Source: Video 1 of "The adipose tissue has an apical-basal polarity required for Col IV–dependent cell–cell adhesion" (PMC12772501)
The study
The authors examine how cells of the fat body, the fly's adipose tissue, are organised and attached to each other in the larva, and what happens to the tissue during its remodelling in early metamorphosis (about 4–14 h after puparium formation, APF).

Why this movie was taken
To follow fat body cells in a living, intact animal through this period. One pupa is seen in dorsal view by wide-field fluorescence at room temperature. Genotype: Lsp2-Gal4 + UAS-NLS-mCherry, with no other manipulation; NLS-mCherry (grey) marks fat body cell nuclei. Single panel. The printed clock is hours:min, from 04:00 (pupa 4 h APF at the start) to 19:24; images were taken every 2 min. Coloured 'dragon tail' lines are automatic nuclear tracks, added only from 1 h after head eversion and only for tracks of at least 90 min. Their colour gives current speed, from blue (0.6 µm/min) to red (3.9 µm/min). Scale bar 300 µm (from the matching figure).

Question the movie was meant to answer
How do the positions and movements of fat body cells change, if at all, over this period, when, and where in the animal?

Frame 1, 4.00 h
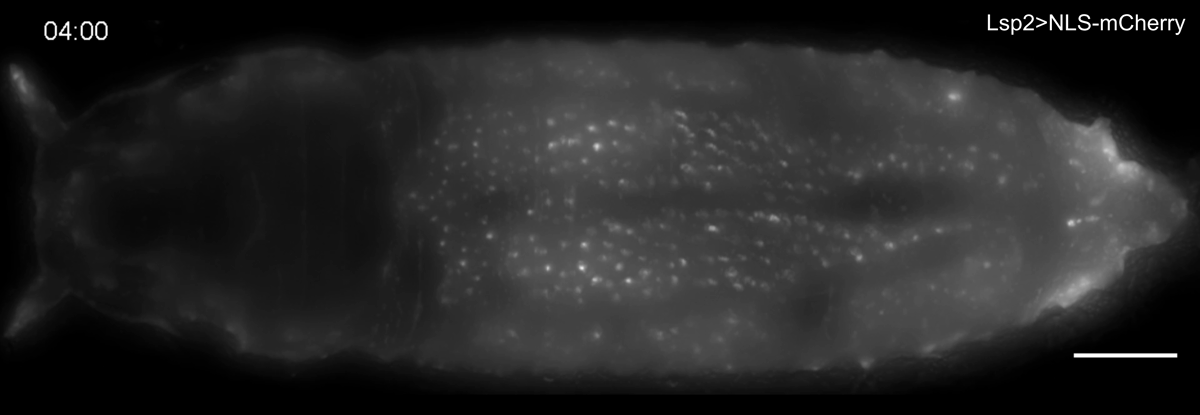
The larval fat body is still organised as continuous tissue here, before any dispersal. This adipose organ stores lipid, glycogen and protein and secretes into the haemolymph. It is built from large polyploid cells held in flat, mostly one-cell-thick sheets by cell–cell contacts and basement membrane. Lsp2-Gal4 drives NLS-mCherry in these cells, so each spot is one nucleus, and nuclear spacing stands in for cell arrangement because membranes are unlabelled.

At 4 h APF the nuclei form two broad bands flanking the dorsal midline, fairly evenly spaced and partly in rows toward the posterior, as expected if neighbours are still attached. The nearly nucleus-free midline strip probably separates the left and right lobes. The anterior third, behind the anterior spiracles, shows almost no nuclei, so dorsal fat body appears confined to the trunk, although wide-field imaging could miss deep or obscured cells.

In other work, ecdysone signalling and matrix metalloproteinases drive remodelling, in which larval fat cells survive, round up and separate rather than dying immediately. Head eversion, at about 12 h APF, involves muscle contractions that force haemolymph forward. The movie tests when cells leave this arrangement, where they go, and whether they move passively or actively. A single frame cannot show motion.

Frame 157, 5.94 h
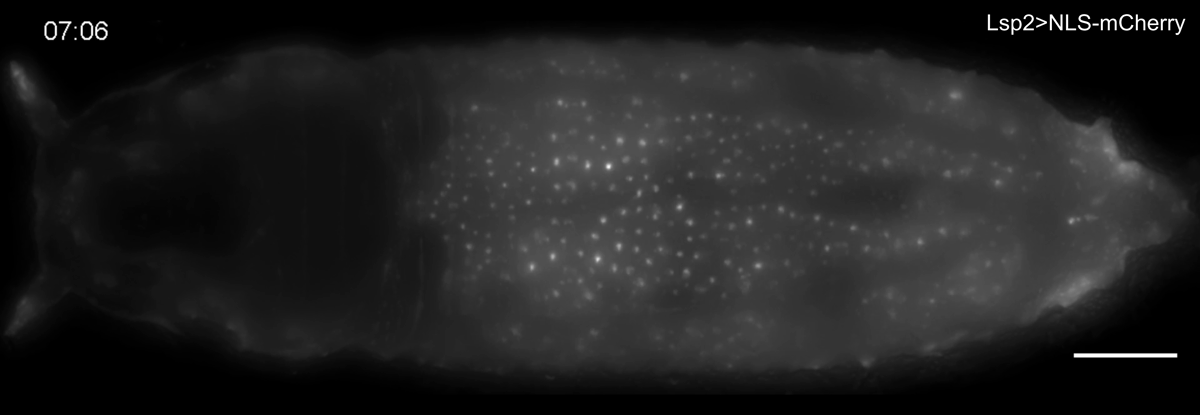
The fat body is shifting as connected tissue rather than scattering. By the printed 07:06, about three hours in, nuclei from the left and right lobes lie closer together across the mid-trunk midline. The nucleus-free strip there has partly filled, while a shorter gap remains farther back. The lobes have moved relative to each other, so the whole animal has not simply shifted inside its case.

The movement comes in bouts, for example in the first hour and again around 05:20–05:50, and does not die away steadily. Within a bout, adjacent nuclei are mostly displaced together. They remain fairly regularly spaced, and the row beside the posterior midline persists, which suggests that most neighbours are still attached. Body-wall or gut movements probably push the flexible sheets, although cells rising into focus could also fill the gap. The streaked mid-trunk nuclei at 04:00 probably reflect movement during exposure, so spacing there was less reliable than I implied.

No nuclei have visibly entered the anterior third. Any early loosening of contacts or matrix has therefore not yet produced long-range dispersal, though nuclei alone cannot show whether adhesion is weakening.

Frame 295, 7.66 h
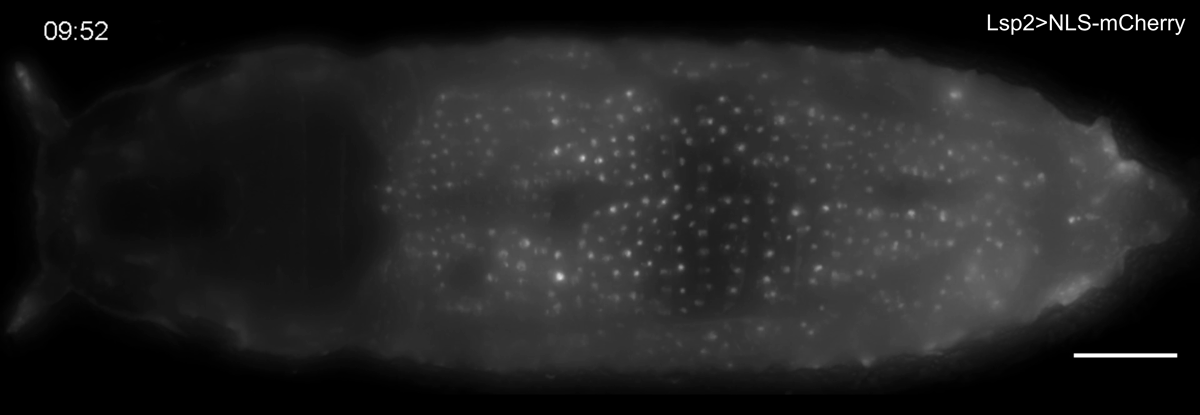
The fat body is being reshaped as coherent sheets, with no sign of single-cell dispersal. From about 07:36 to 08:30 one lobe rounds up along the midline, its edge traced by a smooth arc of nuclei, while the midline gap lengthens. By 09:24–09:52 nuclei span the mid-trunk midline again, leaving only short gaps. The earlier closure was therefore reversible and not a lasting fusion of the lobes.

A dim zone appears under the mid-trunk nuclei from about 08:00 and widens into a transverse band, over which nuclei are evenly spaced and distinct. This is probably the gas bubble known to form in the prepupal abdomen, pressing fat body flat against the dorsal wall and displacing the fluorescent tissue beneath; gut movement is an alternative. The front edge of the fat body also creeps forward by roughly 100 µm, consistent with tissue being displaced by an expanding volume. The anterior third remains empty, so cells look pushed together, not migrating independently.

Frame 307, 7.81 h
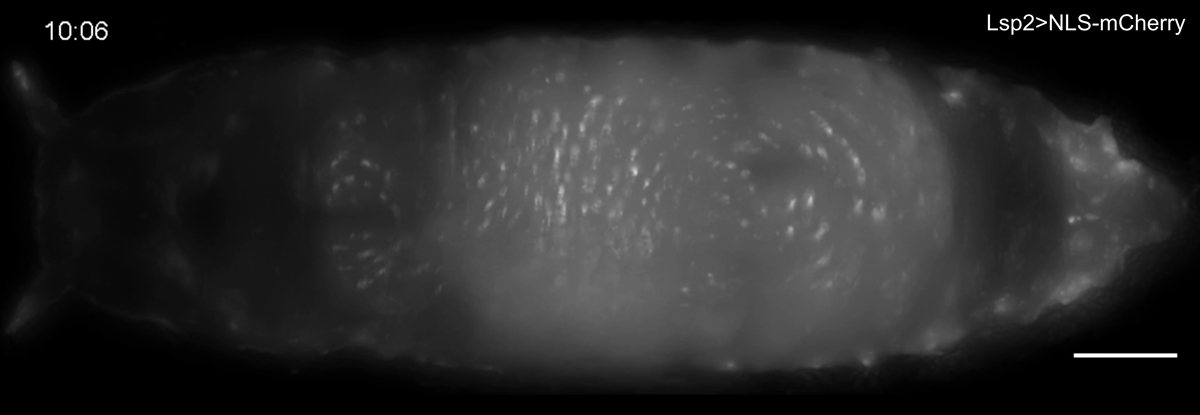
The pupa has entered pupation and head eversion, and its fat body is being carried by whole-body movement. At 09:56 the mid-trunk dim band is gone, the rear quarter or more of the case is empty of fat body nuclei, and the tissue is packed forward. This supports the gas-bubble reading: in other work the abdominal air bubble is expelled into the puparium at the start of pupal ecdysis and displaced first behind the body and then forward, while the posterior segments compress (PMC8331185). By 10:02 transverse folds show at the rear, probably loosening cuticle, and by 10:06 a smooth, rounded abdominal end has moved back about 350 µm.

Between 10:02 and 10:06 two paired clusters of nuclei, about 20 in all, appear in the previously empty anterior region. Abdominal muscle contraction probably pressurises haemolymph and drives cells forward; minutes-scale timing argues against crawling. Aligned streaks suggest motion during exposure, so spacing cannot yet show whether cells have detached.

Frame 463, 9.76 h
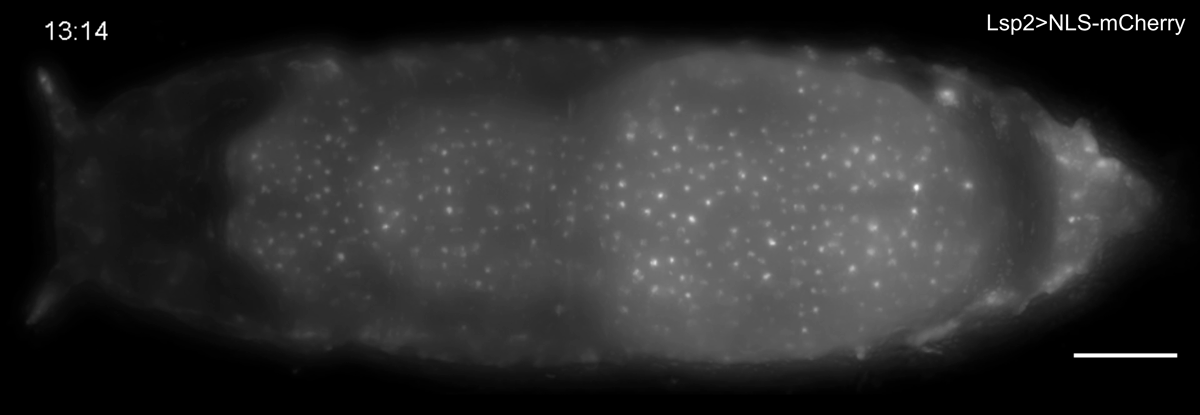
The pupa has completed head eversion, and its fat body cells now occupy head, thorax and abdomen. The head and thorax fill progressively, over about half an hour. Roughly 30 nuclei lie ahead of the old fat body front at 10:06, nearly 60 by 10:20 and over 80 by 10:36, and the leading nuclei advance roughly 300 µm to the notched outline of the new head. Meanwhile the abdomen bends to one side and then the other, as in the alternating 'swing' contractions that are thought to squeeze haemolymph forward and evert the head (PMC8331185). Nuclei at the thorax–abdomen junction are still streaked along the body axis at 10:38, consistent with cells being driven through this narrowing by that pressure. The abdomen keeps settling until about 11:40, after which body outlines barely change.

A slower phase follows. From 11:40 to 13:14 nuclei are distinct points whose local patterns change without comparable body movement. The crowded anterior-thoracic group loosens, and no sheet edges or rows remain. Neighbouring nuclei share much less of their motion after 12:00 than while the body was settling. This is the first good evidence that cells may be moving separately, probably after losing contacts and matrix. Focus changes could contribute, and nuclei alone cannot prove detachment or separate active migration from haemolymph-driven drift.

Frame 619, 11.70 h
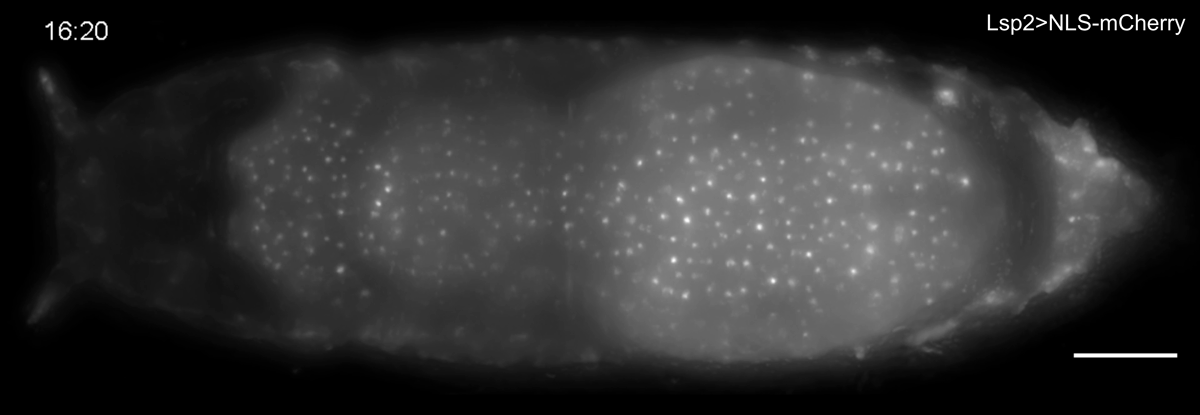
The fat body cells have moved from bulk displacement to slow local rearrangement within a settled pupa. From 13:14 to 16:20 the head, thorax and abdomen keep their outlines, yet nuclear patterns change throughout. Whole-body movement is therefore a poor explanation. Rearrangement is stronger in head and thorax, where nuclei shift about 10 µm in 18 min, than in the abdomen, where they shift about 5 µm. Head nuclei now move almost independently of their nearest neighbours, whereas abdominal and thoracic neighbours still share a little motion.

A bright nucleus near the abdominal midline holds its place within about 20 µm from 13:46 onward while some neighbours rearrange, which argues against a sheet sliding as one. Abdominal spacing stays near 43 µm and hardly changes in evenness, as expected if the cells there are already packed beside one another. Nuclei persist across the thorax–abdomen junction, with no obvious net flow either way.

In other work, fat body cells at about 16 h APF swim without adhesion, driven by actomyosin waves (PMC6113741; PMC12148041). Independent paths of adjacent head cells fit that behaviour, but haemolymph stirring and focus changes remain possible. No tracks are drawn in these frames.

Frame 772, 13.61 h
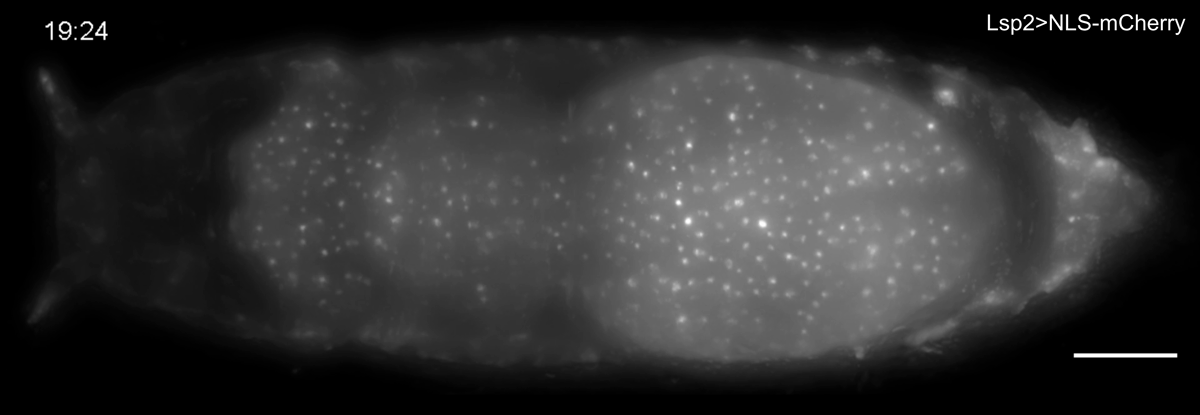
The fat body cells keep rearranging slowly inside a pupa whose body outline stays fixed, but they do not share one motion. The bright nucleus that held its place near the abdominal midline dims and creeps forward about 40 µm between 16:20 and 19:24, while a different nucleus, farther from the midline at first, moves some 65 µm to take up nearly the same site and is the bright one there at the end. Cells thus replace one another at a position. Another bright nucleus nearer the front of the abdomen stays within about 15 µm throughout. That cell may be lodged against a surface or simply less motile.

Head and thoracic nuclei shift about two to three times as far as abdominal ones over the same minutes, and head neighbours move nearly independently. This strengthens the case against a sliding sheet or a uniform haemolymph current.

Nuclei still occupy head, thorax and abdomen, with no sustained net flow between them, so cells delivered at head eversion largely remain dispersed. A nucleus-poor strip along the posterior dorsal midline is clearer from about 17:22, probably where the dorsal vessel or associated tissue excludes cells.

Spacing is no more even than at 16:20, so mutual avoidance gains no support. Independent, active motility is plausible, but without visible tracks local fluid stirring remains possible.

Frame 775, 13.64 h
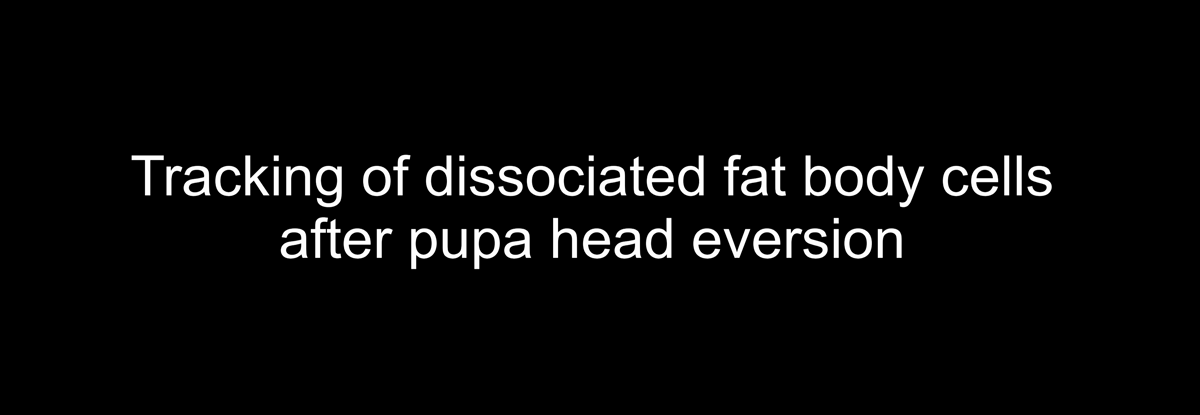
The fat body shows no new behaviour here: a title card interrupts the recording at 19:24 and introduces tracking after head eversion, so the blank field does not mean that nuclei were lost. The authors call these cells "dissociated". That agrees with my inference from the loss of sheet edges and independent rearrangement, but it is their interpretation and not new evidence, because membranes and contacts remain unlabelled.

The tracks should test what the untracked nuclei could not. Detached, self-propelled cells should take differing directions and speeds even beside one another, whereas haemolymph flow should carry neighbours along similar paths, perhaps with reversals. The stated colour range, 0.6–3.9 µm/min, would mean paths of about 50–350 µm over 90 min if sustained. That is far slower than the roughly 300 µm shift within minutes at head eversion, so the two phases probably have different drivers. Requiring 90-min tracks will favour cells that stay in focus.

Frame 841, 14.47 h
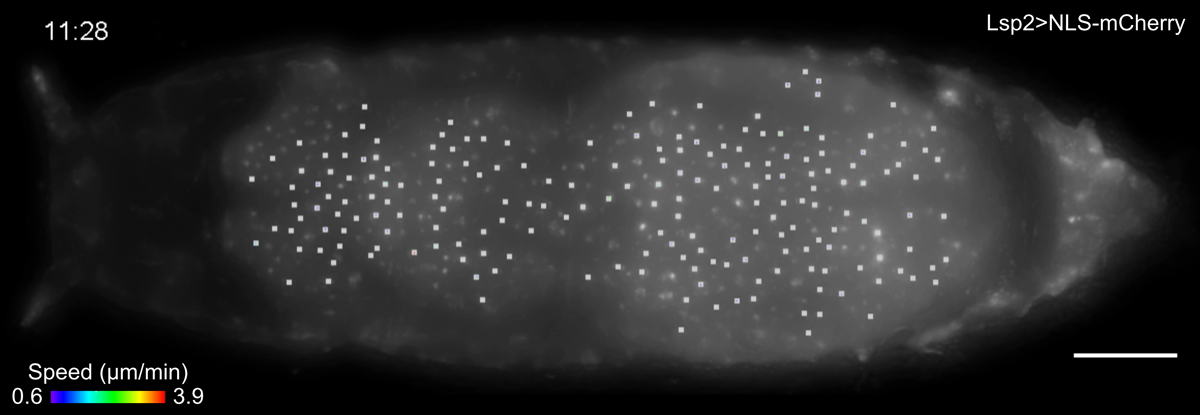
The fat body cells are back at 11:28, an hour or so after head eversion, because the movie has rewound from 19:24 to start tracking. This is the starting state for the slower phase, not a later one. Roughly 200 marked nuclei already occupy head, thorax and abdomen and form a sparse bridge across the thorax–abdomen junction, without rows or sheet edges. Delivery into the head and thorax therefore precedes any movement the tracks will measure.

No tails have built up yet. A few abdominal nuclei carry start-of-track speed colours, slow and intermediate values occurring close together. Neighbours may thus already differ, but at 2-min intervals these speeds mean only a few micrometres, close to localisation error, so I would not call this self-propulsion.

Two bright nuclei in the posterior abdomen are tracked, which should test whether such cells really stay put. Many dimmer nuclei are unmarked, especially at the head's front, so the tracks sample only part of the population.

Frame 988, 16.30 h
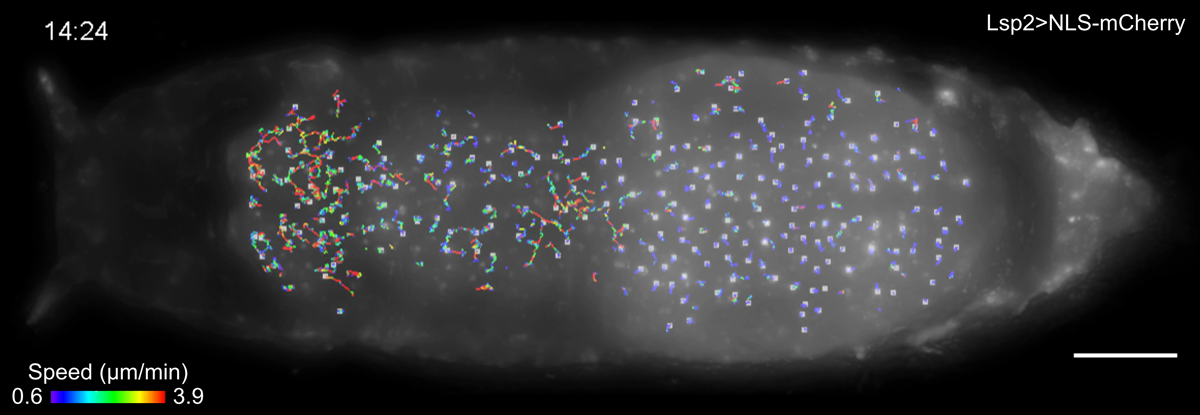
The dispersed fat body cells now move in region-specific ways. Most abdominal cells creep at the slow end of the scale and do not change over this interval. At the thorax–abdomen junction, fast paths appear by 11:58 and persist. In the head, faster movement begins near the front and sides around 12:26–12:58 and spreads through most of the tracked group by 13:28; the typical displacement in 14 min rises from about 7 to 16 µm. The front of the thorax follows, doubling to about 13 µm by 14:24. The paths are bent and differently oriented, so cells are moving locally with no obvious mass flow between regions.

In the anterior abdomen, neighbours take slow, diverging paths between 12:26 and 13:28, most ending less than 40 µm from where they began and one about 80 µm away. This supports detached cells over a sliding sheet and makes a uniform current unlikely. By 14:24 these tails are shorter, so the cells along this margin are settling, although their spacing is no more even.

A gradual speeding up of cells in differing directions fits the onset of swimming. In unwounded pupae at 16 h APF, disabling myosin in fat body cells cut their speed by 50–64%, so much of this movement is normally active (PMC12148041). This movie has no such test: pulsatile haemolymph or muscle movement could add to it, and mislinked dim nuclei could exaggerate speed.

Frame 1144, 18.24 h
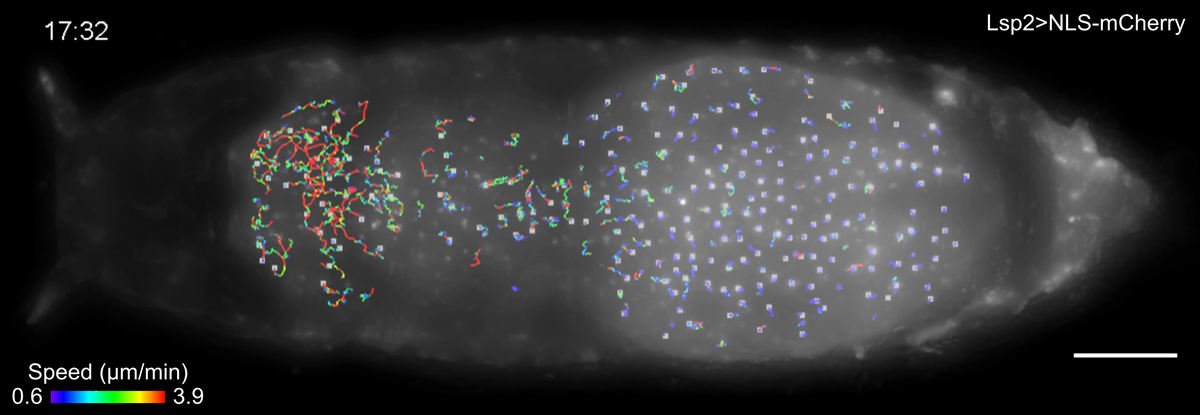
The fat body cells of the head and abdomen diverge further in motility. Abdominal cells stay near the bottom of the speed scale with short tails for three hours, moving only 6–7 µm in 14 min, close to what could be measured. Cells along the anterior abdominal margin move somewhat faster.

In the head, paths lengthen from about 15:26, and by 15:58 many fast, curved, crossing tracks crowd one side, some exceeding 100 µm. Part of that tangle is recent history, since tails last over an hour, but the cells are also faster, with displacement rising to about 24 µm in 14 min. The paths point in different directions and almost all stay within the head, without export to the thorax. Head nuclei are packed at least as closely as abdominal ones in this view, so roominess does not explain the difference. Swimming is the likelier driver: at 16 h APF fat body cells are known to move faster in head and thorax than in the abdomen, with neighbours heading independently, and largely through their own myosin (PMC12148041). Haemolymph flow could contribute, and mislinked dim nuclei could exaggerate tangled paths.

The front of the thorax also speeds up until about 16:30, and fast paths continue at the thorax–abdomen junction. Fewer thoracic cells are tracked by 17:32, but dim untracked nuclei remain, so this does not show that cells left.

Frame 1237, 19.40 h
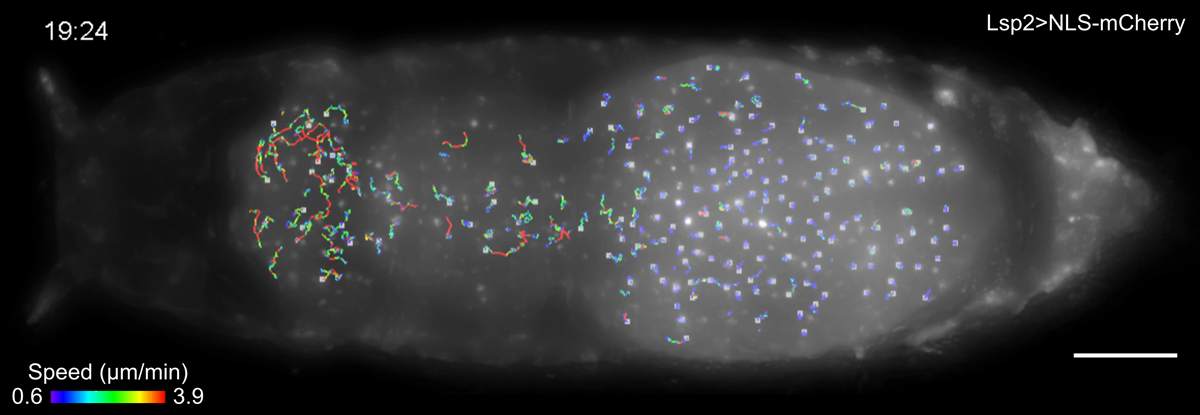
The fat body cells keep their regional difference in motility to the end of the recording. Abdominal cells remain slow, with short tails, as if confined by neighbours or simply less motile. Head cells still include fast, bent paths at 19:24, running in differing directions with no stream into the thorax.

The tangle of head paths thins from about 18:30, and displacement of the cells still tracked eases from about 24 to 19 µm in 14 min. This is weak evidence that head cells are calming. No track starting after about 17:54 could reach 90 min, so lost tracks are not replaced: tracked head and thoracic nuclei fall by roughly 40% between 17:42 and 19:08 while abdominal ones barely change, and unmarked nuclei remain in both head and thorax. Several tails, including a fast hooked one in the thorax, also stay frozen after their nucleus marker disappears.

Overall, the cells first move as sheets, are then propelled forward at head eversion, and end as dispersed cells with locally differing motion. Self-propulsion is the better-supported cause of that last phase, from their independent directions here and from myosin tests in other work (PMC12148041), but this movie alone cannot exclude a share from haemolymph.

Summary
The larval fat body begins as connected sheets of large cells that store nutrients. From 04:00 to about 09:50, NLS-mCherry nuclei stay in two trunk bands. The lobes shift in bouts, with neighbours moving together, and the midline gap between them closes and reopens, so the tissue is moved and reshaped without visible scattering. Gut or body-wall movement and an expanding gas bubble are probable causes.

From about 09:56 to 10:38 the animal undergoes head eversion. Nuclei first enter the empty anterior between 10:02 and 10:06 and fill it over about half an hour, reaching the new head. The abdomen bends from side to side meanwhile, and haemolymph pressure from such contractions probably drives the cells (PMC8331185). The body settles by about 11:40.

Afterwards the body outline is stable, but nuclei change neighbours without rows or sheet edges, as expected of detached cells. Tracks from 11:28 show abdominal cells that stay slow, while head cells speed up from about 12:30 and the front of the thorax follows. No sustained flow between regions is evident. Detachment probably occurs around eversion, but unlabelled contacts and matrix leave its timing and mechanism open.

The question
The movie answers when and where clearly, but how only partly. Before eversion, cells stay in the trunk and shift mainly together (04:00 to 09:52). At eversion they are rapidly redistributed into head and thorax (09:56 to 10:38; 10:06 catches the entry). Afterwards they remain throughout the body and move locally, in differing directions (untracked 11:40 to 19:24; tracked 11:28 to 19:24). By about 17:00 head cells shift some 24 µm in 14 min and abdominal cells 6–7 µm. Nearly independent head neighbours argue against an intact sheet or one uniform current. In other work such movement at 16 h APF is largely active, myosin-dependent swimming, faster in head and thorax than abdomen (PMC12148041). That is the likelier reading here, but the movie cannot itself exclude local haemolymph stirring, or show when contacts break. It follows one animal, tracks only some nuclei and lacks depth.

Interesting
Head cells move faster than abdominal cells for hours, and they begin slow and speed up over about five hours after head eversion. Head nuclei look no more loosely packed than abdominal ones, so different motility is likelier than extra room, although depth is not resolved. I am fairly sure of the difference, though mislinked tracks may exaggerate it, and less sure of the cause. Volumetric imaging with inert haemolymph beads, while blocking fat-cell myosin from eversion onward, would show whether swimming switches on gradually.

Cells first enter the anterior as two clusters flanking the midline at 10:06. They may pass around a midline organ, or remain attached as left and right groups. The pattern is clear; its meaning is speculative. Imaging every few seconds with membrane and collagen IV labels would show whether sheets, clumps or single cells enter.

One bright nucleus near the front of the abdomen, close to the midline, keeps within about 15 µm from about 14:00 to 19:24, while farther back one nucleus creeps away and another takes its place. The still cell may be anchored, jammed or another Lsp2-Gal4-expressing type. The stability is fairly certain, the explanation weak. Photoconverting such cells, labelling membranes and basement membrane, and repeating across pupae would test this.

